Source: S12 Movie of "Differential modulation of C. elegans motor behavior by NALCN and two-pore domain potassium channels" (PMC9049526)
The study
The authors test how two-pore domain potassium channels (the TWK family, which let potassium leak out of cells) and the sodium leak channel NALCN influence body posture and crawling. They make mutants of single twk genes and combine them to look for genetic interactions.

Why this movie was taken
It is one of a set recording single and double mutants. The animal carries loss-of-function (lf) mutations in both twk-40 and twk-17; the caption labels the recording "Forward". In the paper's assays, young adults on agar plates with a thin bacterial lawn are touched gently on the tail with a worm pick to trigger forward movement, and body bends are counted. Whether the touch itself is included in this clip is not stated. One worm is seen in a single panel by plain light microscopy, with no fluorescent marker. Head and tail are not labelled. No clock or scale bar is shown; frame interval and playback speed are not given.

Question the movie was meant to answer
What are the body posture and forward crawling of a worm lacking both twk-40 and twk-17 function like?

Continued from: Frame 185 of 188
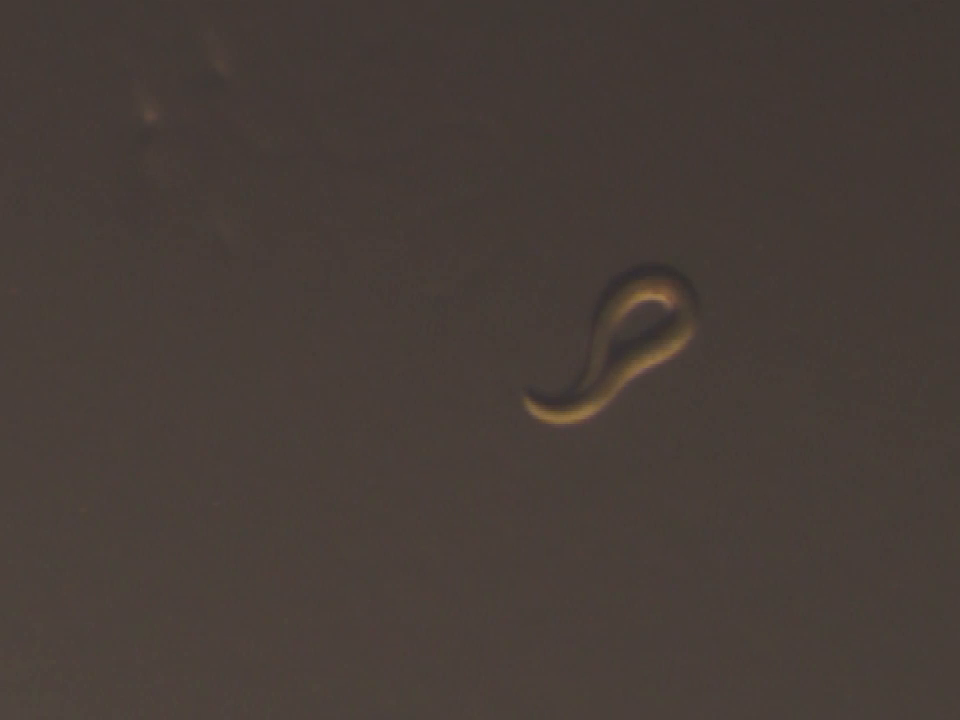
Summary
Crawling in *C. elegans* relies on dorsal and ventral body-wall muscles contracting alternately. In other work, AVB interneurons and B-type motor neurons carry these bends tailward. TWK channels oppose NALCN's depolarising sodium leak, so losing them should raise excitability, which this movie does not measure.

The double mutant starts in a deep S (frame 1) and crawls forward throughout. Its head switches sides into a new hook (16–39), begins to switch back (54) and forms a full bend on the first side (74), which it prolongs until the deep S returns (100). The head then switches sides once more (125). Each bend stays nearly fixed on the plate while the body slides through it and the tail follows the head's path, so muscle contraction becomes thrust with little slip. Advance slows during some head bends. The last bend deepens through a hook (148) into a loop that touches the trunk (166). The head slides past the tail and continues (185), without reversing. Frame interval is unknown, so these are frame numbers only.

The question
The movie answers the question partly. In this one *twk-40(lf); twk-17(lf)* worm, major body bends turn it through roughly 180–260°, about one wave spans its length, and both sides bend deeply (1, 54, 100). Before the loop, head-to-tail distance is only 0.3–0.4 of body length. Forward propulsion is preserved and low-slip, with no reversal visible (1–185). Late in the clip the path folds into a self-contacting loop (166–185).

Companion recordings suggest this posture is abnormal: the wild-type worm's main bends turn about 70–110° with a ratio of 0.8–0.9, and the *twk-17(lf)* worm looks similar. The *twk-40(lf)* worm bends deeply too (mostly 110–170°, once about 220°; ratio 0.4–0.7). Losing *twk-17* therefore does not visibly relieve the deep bending of *twk-40(lf)*. Whether it worsens it needs more worms, since each genotype is one animal, traced by hand in a few frames, on differing lawns. Speed, and whether the worm was touched, remain open.

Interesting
1. The worm loops as in an omega turn without backing first (148–185). Forward drive may continue while neck contraction outlasts its usual limit, or this may be a chance steep turn. In the companion clip, *twk-40(lf)* also hooks deeply but reopens without looping. I am confident of the loop, unsure of its cause. Counting loops across genotypes, with calcium imaging of SMD and RIV neurons, would test this.

2. Deep bends cost net progress. The body slides about 1.7 body lengths along its path but its centre shifts only about half a length, partly because the worm turns. High curvature may therefore trade distance for steering. I am fairly sure of the distances, less of the trade-off; midline tracking of many worms against controls would measure it.

3. Advance slows around some head bends (16–39, 54–74, 100–110, 110–125, 125–148). Strong head contraction may delay extension, or motor drive may fluctuate. The clip repeats frames in a regular pattern too brief to explain these lulls, but the capture rate is unknown. Timed tracking with calcium imaging of head muscle and B-type neurons would separate these, and cell-specific channel rescue would test the mutations' role.

